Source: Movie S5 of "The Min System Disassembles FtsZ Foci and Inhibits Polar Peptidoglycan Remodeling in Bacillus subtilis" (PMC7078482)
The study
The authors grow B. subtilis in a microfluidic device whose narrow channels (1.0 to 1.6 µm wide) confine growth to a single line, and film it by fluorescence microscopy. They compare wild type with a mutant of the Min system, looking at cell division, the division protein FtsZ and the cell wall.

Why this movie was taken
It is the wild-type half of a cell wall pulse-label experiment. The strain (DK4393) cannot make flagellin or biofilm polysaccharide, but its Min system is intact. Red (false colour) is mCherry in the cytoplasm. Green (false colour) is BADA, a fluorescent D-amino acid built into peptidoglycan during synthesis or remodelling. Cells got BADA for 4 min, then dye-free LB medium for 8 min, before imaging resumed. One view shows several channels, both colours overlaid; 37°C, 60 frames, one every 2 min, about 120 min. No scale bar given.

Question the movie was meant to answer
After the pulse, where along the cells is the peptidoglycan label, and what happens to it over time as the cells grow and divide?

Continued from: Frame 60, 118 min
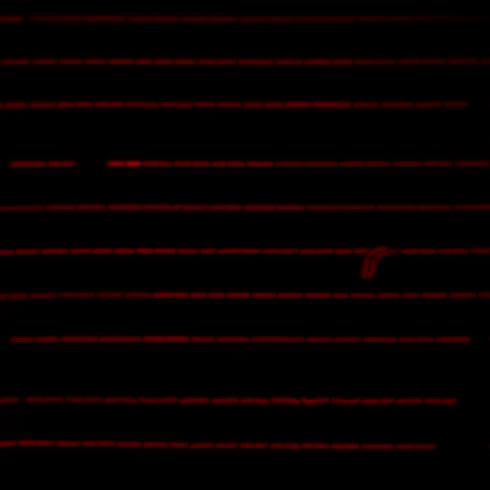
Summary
*B. subtilis* rods elongate by adding wall along their cylinders and divide by building cross-walls that are later split into two poles. At 0 min, BADA marks sharp septal bands over a fainter side wall. The bands then move apart but stay narrow, so growth inserts unlabelled wall between them: fifth-file cells double every 33-37 min up to 80 min, and some third- and seventh-file runs nearer 40. From 4 to 74 min, several labelled septa split and leave BADA on poles. Newer junctions without bands become common from about 18 min, as cells divide using unlabelled precursors. Files shed their terminal cells throughout.

Many compartments lose mCherry in the first 20 min, probably by lysis, while sisters across closed septa often stay full. The emptied walls persist, then are compacted between growing neighbours. Later losses occur in the fourth and second files at 40-44 min, the eighth at 62 min and a slow-growing fourth-file cell at 118 min. A cell projecting from the sixth file comes free at 54 min, folds into a hairpin and roughly triples in area by 102 min, so growth at the usual pace does not need the channel.

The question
The pulse label is strongest at division sites, as narrow bands or X-shaped splitting septa, and weaker along side walls (0-12 min). Septal label does not visibly spread. It stays with its septum and passes to the resulting poles, in the fourth file as two marks flanking one junction by 48 min. From 12 to 46 min, several septal bands keep about half of their signal. The total label in living side walls, counted so that growth cannot dilute it, falls below a quarter, and emptied shells fade about as much although they neither grow nor build wall. Early shells look bright mainly because they are compacted. Few bands remain at 86 min, and none is clear at 118 min.

The movie answers location and septal inheritance clearly, but label loss only partly. Growth dilutes side-wall label and carries marked cells away. Fading of dead walls points to bleaching or chemical loss as well, and the display's dark cutoff exaggerates loss of faint signal. Turnover of about 50% per generation (PMC10653849) and removal of terminal D-amino acids (PMC11492190) are known from other work but cannot be separated here. The better persistence of septal label fits more stable septal and polar wall without proving it. The role of Min needs the mutant comparison.

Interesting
1. Early lysis often takes one sister beside a labelled septum. No comparable early wave is evident in the paper's unlabelled wild-type movie or its BADA-labelled *minD* movie, so BADA alone does not explain it, although strains and handling differ. Prophage endolysin, which leaves ghosts with largely intact wall (PMC5589764), illumination or faulty septal hydrolysis could cause it. Repeats with and without label and light, a membrane-integrity dye and prophage-free or hydrolase mutants would help.

2. Fifth-file cells show mostly straight septa and less distinct junctions, and one boundary present at 0 min still joins its two cells at 98 min. Side-wall label on its two sides differs about 1.7-fold at 0 min and about 3-fold by 18 min. This could reflect a chaining lineage with low activity of SigD-dependent separation enzymes such as LytF (PMC10653849), and different label uptake or trimming. Confidence is low, because channel width, focus or display scaling could contribute. A hydrolase-promoter reporter, with channel widths recorded, would test it.

3. Two fourth-file cells beside the crushed shell of an earlier loss grew at less than half the usual rate by 76-86 min, almost stopped by 108 min while mCherry rose about 20%, and one emptied by 118 min. A first-file cell slowed similarly without emptying in view. Slow growth may precede lysis, or wall debris may impede growth. Confidence is moderate for the sequence but low for generality. Longer lineage tracking with membrane-potential and stress reporters would test it.

